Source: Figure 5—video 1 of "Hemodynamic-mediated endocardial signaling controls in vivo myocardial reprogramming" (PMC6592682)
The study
The authors destroy ventricular heart muscle cells in young zebrafish with a drug-activated genetic system, follow recovery, and test whether blood flow and candidate flow-sensing genes, including the mechanosensitive channel gene trpv4, play a part in it.

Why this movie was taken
It is the wild-type control for a matching movie of a trpv4 mutant, made to document blood flow through the heart. The fish is an uninjured wild type at 2 days post-fertilization (dpf), according to the caption. Imaging is high-speed bright-field, with no fluorescent marker or colour; contrast comes only from the tissue and moving cells. It is a single panel, 504 by 500 pixels, with no labels, clock or scale bar. The methods give 40 ms per frame for the camera; whether the file plays in real time is not stated, and some of its 439 frames are repeats. The paper does not say which structures in the frame are which heart chambers.

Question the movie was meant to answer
How does blood move through the heart of a wild-type embryo over the heartbeat, and in which direction or directions?

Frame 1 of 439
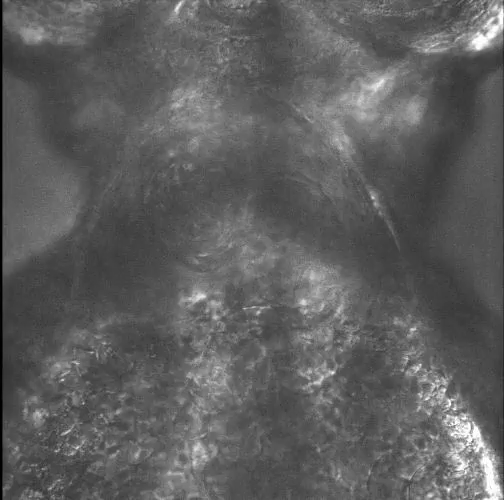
The system is the pumping heart of a two-day-old zebrafish, seen between the head, with the eyes at its edges, and the granular yolk. At this age the heart is known to be a looped tube with an atrium and a ventricle: a thin muscle wall lined by endocardium. Blood returns over the yolk through the common cardinal veins, enters the atrium at the sinus venosus, crosses the atrioventricular canal into the ventricle and leaves by the outflow tract toward the head. Working valves have not yet formed, and in other wild-type embryos at this stage blood flows backward through the canal for part of each beat (PMC2773122). In other studies, this back-and-forth flow switches on klf2a in the endocardium, partly through the calcium channels Trpv4 and Trpp2 (PMC10817848), which helps shape the valve. This uninjured wild type sets the normal flow pattern against which the trpv4 mutant will be compared.

In this frame the heart probably occupies the midline tissue at the head–yolk border, where curved, wall-like contours surround darker spaces that may be lumen. Unstained tissue scatters light too similarly to separate the chambers with confidence, and one frozen instant shows neither the phase of the beat nor the direction of flow. Moving walls and red blood cells must reveal those.

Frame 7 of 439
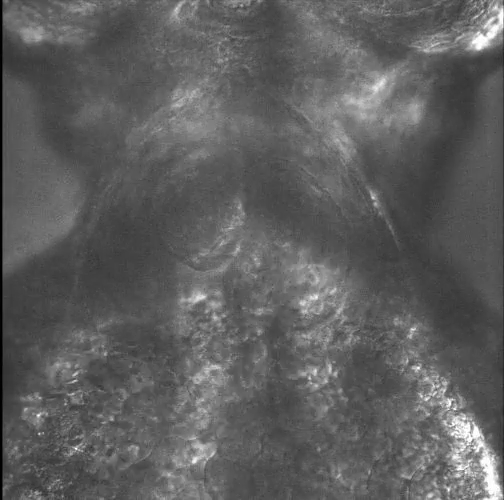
One heart chamber, next to the front of the yolk, is full and is probably starting to contract. Its side walls already move inward, narrowing it by roughly a fifth, while its yolk-side wall stays bowed toward the yolk until about frame 6 and sharpens. Muscle that begins to shorten around a full lumen would tighten the wall in this way, although part of the sharpening could be the wall swinging into focus. If this is a ventral view, normal looping suggests the ventricle, but the chamber's identity is not settled. Frame 6 repeats frame 5, so the interval is five new images, nominally 200 ms.

The granular texture that I called yolk is largely blood. Its small rounded cells stream from both flanks toward the midline and, close to the midline, toward the head, which is the direction of the venous inflow. This is fast venous return. Inside the heart the cells are too faint or too fast here to show a direction, so any backflow there cannot be read yet.

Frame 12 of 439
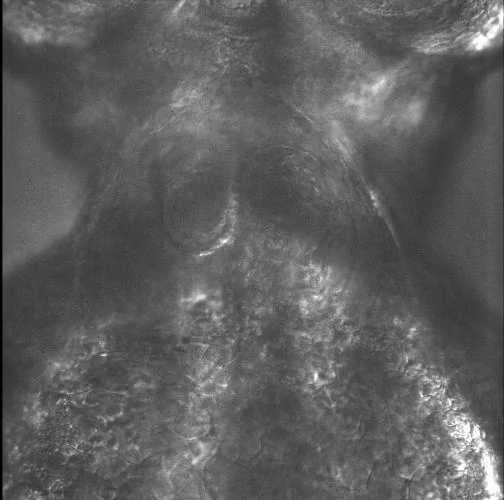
The two heart chambers are now working in opposite phases: one contracts while its neighbour fills. The chamber next to the front of the yolk draws its yolk-side wall steadily headward, so its rounded outline becomes smaller and the bright crescent along its inner edge narrows and sharpens. Shortening heart muscle would draw the wall in this way and raise the pressure inside. Meanwhile, across the midline, a second chamber swells: its smooth arched front wall, barely visible at frame 7, moves headward and is clear by frame 12, and its outer wall moves outward.

Blood is filling that second chamber directly. Cells beside the yolk move headward into it, and cells in its body run headward toward the arch, slowing as the chamber distends. A chamber that takes blood straight from the yolk should be the atrium, which makes the contracting chamber probably the ventricle. The venous streams slow at the same time, most strongly near the midline, as expected if the filling atrium offers rising resistance. No backward stream from the ventricle into the atrium is seen in these frames, but ejection into the outflow tract cannot be followed.

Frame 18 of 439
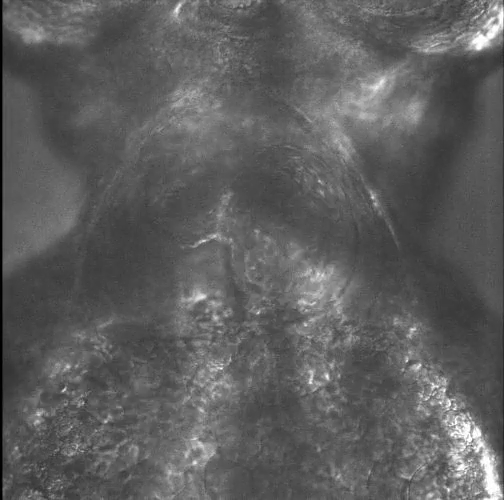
The ventricle (probable identity) passes from its smallest size into relaxation, while the atrium is full and its inflow almost stops. The ventricle is narrowest at about frames 12–14, roughly a third narrower than at frame 1. From 15 its outer side wall already springs back outward, although the wall nearest the midline and yolk keeps being drawn in and bends into a sharp angle by 18. The sharp fold therefore marks the start of refilling as much as the end of emptying.

The atrium's front arch and outer wall hardly move after frame 14. Blood in it and in the venous streams near the midline is almost still at frames 13–15, so cells become distinct as small rounded shapes and a dark line shows on its midline side at 18. At frames 16–18, blood in the atrium sets off again headward and toward the midline, into the region where the canal should lie. This is probably early forward filling, drawn by the relaxing ventricle before the atrium squeezes. Cells are not followed all the way through the canal, and the moving fold may carry some of them. Blood flowing the other way, into the atrium, is not seen here.

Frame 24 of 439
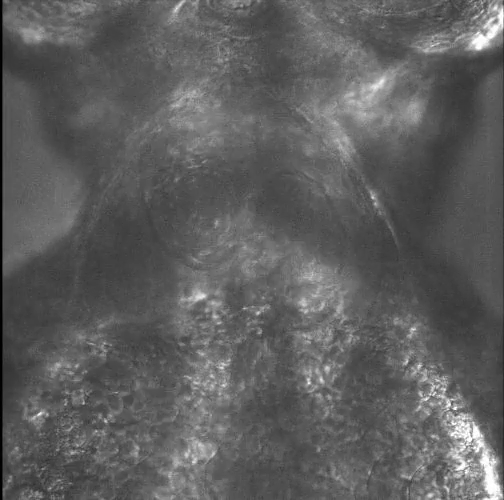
The heart has switched phase: the atrium is probably contracting while the ventricle completes its refilling. The ventricle leads, because its outer side wall is already back out by frame 19, when the atrium's outer wall has only just begun to slant inward. The atrium then shrinks through frames 19–24: its dark midline edge goes, its distinct blood cells blur into fast motion, and its front arch comes down toward the yolk. Over the same frames the ventricle's fold opens and its yolk-side wall bows toward the yolk again, with fine curved streaks inside. Relaxation followed by an atrial push would fill the ventricle in this order.

Blood supports forward filling. Beneath the atrium's front arch it runs toward the midline and the ventricle at frames 22–24, while bright cells appear inside the ventricle's outer, head-side wall from 19 and then slide along it toward the yolk, as expected of blood sweeping round a filling chamber. The flow through the canal itself is too fast to follow, so a brief backflow there is not excluded. In the veins near the midline blood almost stands still while the atrium squeezes, with no strong reflux over the yolk.

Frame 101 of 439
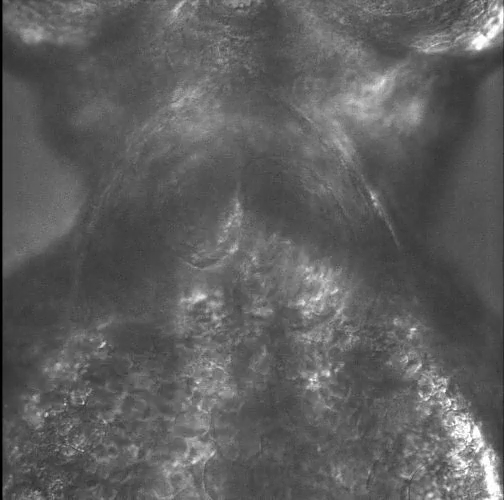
The heart is repeating the same two-chamber beat, with no visible drift in pumping. At frame 78 the ventricle (probable identity) has already begun to contract. It is narrow by 82–85, its fold is sharpest at 89 as the outer side wall springs back, it reopens by 91–93, is widest at 94–95, and by 101 it is contracting again. The atrium's curved front wall stands farthest headward late in ventricular contraction, and an oblique outer edge shows beside the blood as the ventricle reopens, then fades. This order fits atrial emptying into a relaxing ventricle. A pacemaker at the venous end, with conduction slowed at the canal, is known to produce such alternation.

The beat lasts about 23.5 frames. Leaving out the repeated frames, that is about 20 new images, nominally 0.82 s or 1.2 beats per second. That is slower than the 1.7 per second reported for other embryos of this age (PMC2773122), so anaesthesia or cooling may have slowed the heart, unless the nominal frame time is wrong.

Blood streams over the yolk toward the midline throughout, fast near the midline early in ventricular contraction and nearly still there at frames 84–92. In the atrium, blood steps headward and toward the ventricle again at 86–87, while flow through the canal during the atrial squeeze remains too fast to read.

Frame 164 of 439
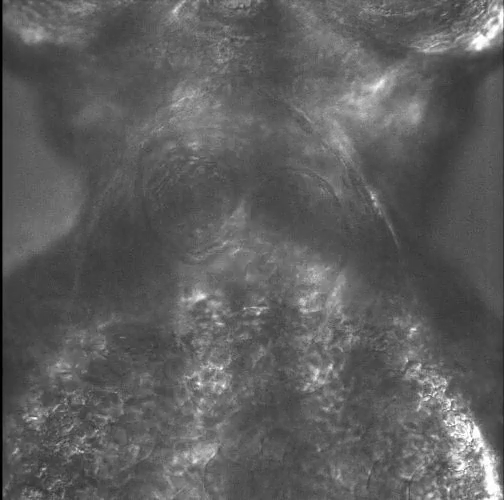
The heart keeps a steady two-chamber rhythm and has not changed its pumping. The ventricle (probable identity) is already narrowing at frames 147–150, is narrow by 153, is folded most sharply at 160 as its outer wall springs back, and is rounded again by 164. Each phase comes three beats, about 70 frames, after its counterpart in the cycle ending at frame 101. Such regularity suggests a stable pacemaker and intact conduction.

An oblique edge, probably the atrium's outer wall, sharpens beside the blood at frame 161, just as the ventricle reopens. By 164 the atrium's front wall is a small, clear double arch lying closer to the yolk, probably contracted muscle seen edge-on, so its position, not its clarity, tells filling from emptying. A short bright line on the yolk midline at both 141 and 164 may be inflow tissue tugged by each atrial beat.

Blood repeats its own cycle. It runs headward into the atrium at frames 145–153, almost stops there at 154–157, then sets off headward and toward the ventricle at 157–158. This supports forward filling that begins before the atrial squeeze. No reverse stream into the atrium appears in these phases, but the fastest part of the beat is still unreadable.

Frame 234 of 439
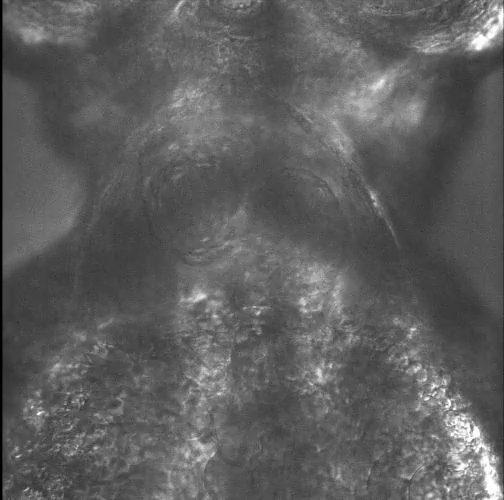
The heart keeps the same coordinated beat: its walls at frame 234 nearly match those at 164 and 211, three beats and one beat earlier. Pacemaking and conduction therefore look stable, with no sign of weakening contraction.

The ventricle (probable identity) does not move as one piece. Its width falls slowly from about frame 213 to 225 as the crescent sharpens and moves headward. The outer side wall then rebounds at 226–229, while the wall nearest the midline keeps folding until 230–231. That wall returns over about five frames, and by 234 the chamber is rounded with streaks inside. The early rebound fits relaxation that starts on the side away from the atrium, before the atrium squeezes.

As the ventricle contracts, blood runs headward into the atrium at 217–224, and fine speckles fill the region beneath the arch. These cells almost stop at 225–226, and blood in the atrium then moves toward the ventricle at 227–228. By 234 the speckles have thinned and the double arch has returned. The midline bright line also appears briefly at 225, so it is not specific to atrial contraction as I suggested. Backward flow is not seen in the phases where blood can be read; the squeeze itself is too fast.

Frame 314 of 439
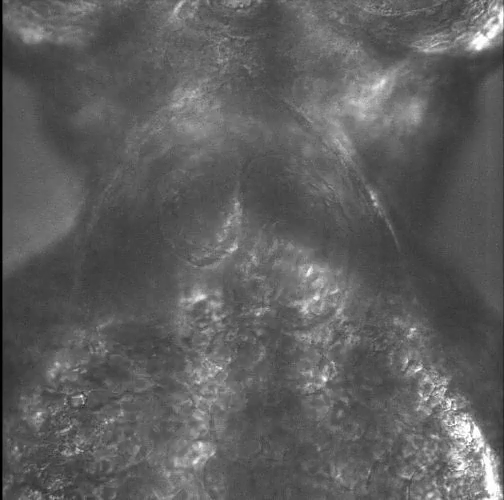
The heart keeps its stable alternating beat, and at frame 314 the ventricle (probable identity) is partway into contraction, its crescent closely matching frame 291. In between, its width is least at about 294–296, its fold is sharpest at 301, loosens by 303 and is rounded again by 305; it is fullest at about 305–308 and has narrowed by roughly a fifth at 314.

The atrium is at its fullest as the ventricle finishes contracting: the dark midline-side edge first noted at frame 18 returns at 300, then disappears as the ventricle reopens. This recurrence favours a real part of the beating chamber over passing cells. Blood runs headward into the atrium at 292–295, nearly stops at 295–299, and starts toward the ventricle at about 297–300. Fine speckles beneath the arch then give way to the smooth double arch at 305–308, while bright specks at the ventricle's head-side wall slide toward the yolk at 304–309. The exchange fits blood passing from atrium to ventricle, since the moving specks differ from beat to beat while the walls repeat.

No single cell is followed across the canal, and during the atrial squeeze its flow is too fast to tell whether any returns.

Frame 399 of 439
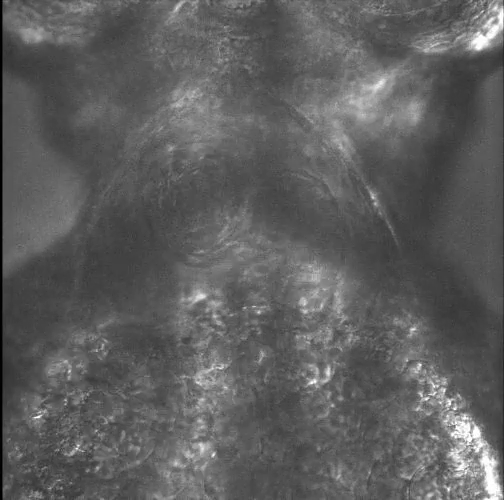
The heart still beats at the same rhythm, with the ventricle (probable identity) at frame 399 closely matching its state at 376, one beat earlier. Pacemaking and conduction therefore look stable, with no visible loss of contraction.

The ventricle is fullest at about 376–379 and then narrows, with its yolk-side wall tightening visibly by 385. Its outer side wall rebounds by 394 while the fold is still sharp at 394–395; the fold opens by 397 and the chamber is rounded and streaked again by 399. Refilling is again faster than emptying, and it begins before the atrium's outer wall slants inward at 395–396.

Blood follows the walls. It moves headward into the atrium at 380–389, almost stops at 390–393, and in the atrial body steps headward and toward the ventricle at 392–393. Fine speckles occupy the atrial region from 387 to 396, then give way to the smooth arch at 399, and bright specks sliding toward the yolk reappear inside the ventricle's head-side wall. This repeated exchange is direct support for atrial blood moving forward into the relaxing ventricle, although no single cell is followed through the canal. No reverse stream is seen in the readable phases.

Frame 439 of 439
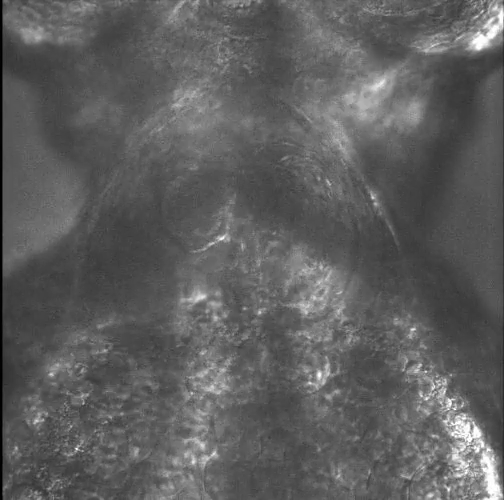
The heart ends the movie with the ventricle (probable identity) at its narrowest, the end of contraction, and the atrium full. Frame 439 nearly repeats 416, one beat earlier, so pacing and conduction look stable to the end.

The ventricle's folded wall is drawn farthest in at 419, reopens by 422 and is rounded and streaked at 425–427. The chamber then narrows, its crescent sharpening at 430–433 and flattening by 436, as shortening muscle would produce. Blood beside the atrium's outer edge appears as bright, elongated shapes at 419–421, as the atrium's outer wall slants inward, then disperses by 422 as the smooth arch returns. This fits the start of the atrial squeeze, and its direction at that spot cannot be read.

Before that squeeze, at 416–417, atrial blood moves headward and toward the ventricle; after it, cells in the ventricle slide along the head-side wall toward the yolk at 422–424. Blood then refills the atrium headward at 428–436 and is nearly still by 436–439. The control thus shows regular, alternating pumping with mainly forward movement of blood from yolk to atrium to ventricle. A short reversal in the canal during the fastest frames can be neither shown nor excluded.

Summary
The two-day heart pumps as two chambers in sequence. Blood from both flanks streams over the yolk toward the midline and headward into the probable atrium, which fills while the probable ventricle contracts. In the first cycle the ventricle is widest at about frames 24 and 1, narrows by about a third by 12–14, and its outer wall springs back at 15–19. The wall nearest the midline and yolk folds until 18–19 and returns by 24. The atrium swells from about frame 5 to 14, stays full, and shrinks from about 18 to 24. The movie holds nearly 19 such beats, with no missed beat or drift. A stable pacemaker and intact conduction would explain this.

The beat lasts 23.5 frames. About one frame in 7.5 is a repeat, so a beat is 20.4 distinct images, nominally 0.82 s at 40 ms each (1.2 per second). That is slower than the 1.7 per second reported for other embryos at this age (PMC2773122).

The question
The movie answers much of this. Moving blood is mainly forward. Near the midline the venous streams run fast at about frames 24–9 and almost stop at 13–22, while the flanks keep flowing. Blood enters the atrium headward at about 6–12 and is nearly still at 13–15. At 16–18 atrial blood moves headward and toward the ventricle, before the atrium's outer wall shrinks, as early filling would. At 22–24 blood under the atrial arch runs toward the midline, and cells in the ventricle sweep along its outer wall. The sequence recurs across the movie. No reverse stream from ventricle to atrium appears at frames 6–18; at 19–5 blood in the canal is too fast or faint to read. Backflow there is therefore neither shown nor excluded. In other embryos backflow lasts over 30% of the beat at normal rates, and slowing the heart by 30% cut it by up to 60% (PMC2773122), so a slow heart may show less. Chamber identities are probable, strengthened by blood entering the atrium straight from the yolk.

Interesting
1. The ventricle relaxes unevenly. Its outer wall rebounds at 15–19 while the midline side still folds, and blood starts toward it before the atrium squeezes. Elastic recoil or suction could begin filling. I am confident of the wall order, less of volume. Fast three-dimensional imaging, before and after blocking atrial contraction, would test this.

2. Blood near the atrium becomes distinct late in ventricular contraction (frames 13–18) because flow there nearly stops; this holds across beats. Blood over the yolk midline even steps slightly backward in several beats at about frame 17. That could be a brief reflux as contraction begins at the venous end, or tissue motion, so confidence in reflux is low. Tracking gata1-labelled red cells at several hundred frames per second would decide.

3. A granular band lies inside the ventricle's yolk-side wall (frames 101, 314), and in the kymograph two boundaries move together. The band could be myocardium and cardiac jelly, or blood along the wall. Confidence in its identity is low. Separate myocardial and endocardial reporters, with labelled blood, would identify it.

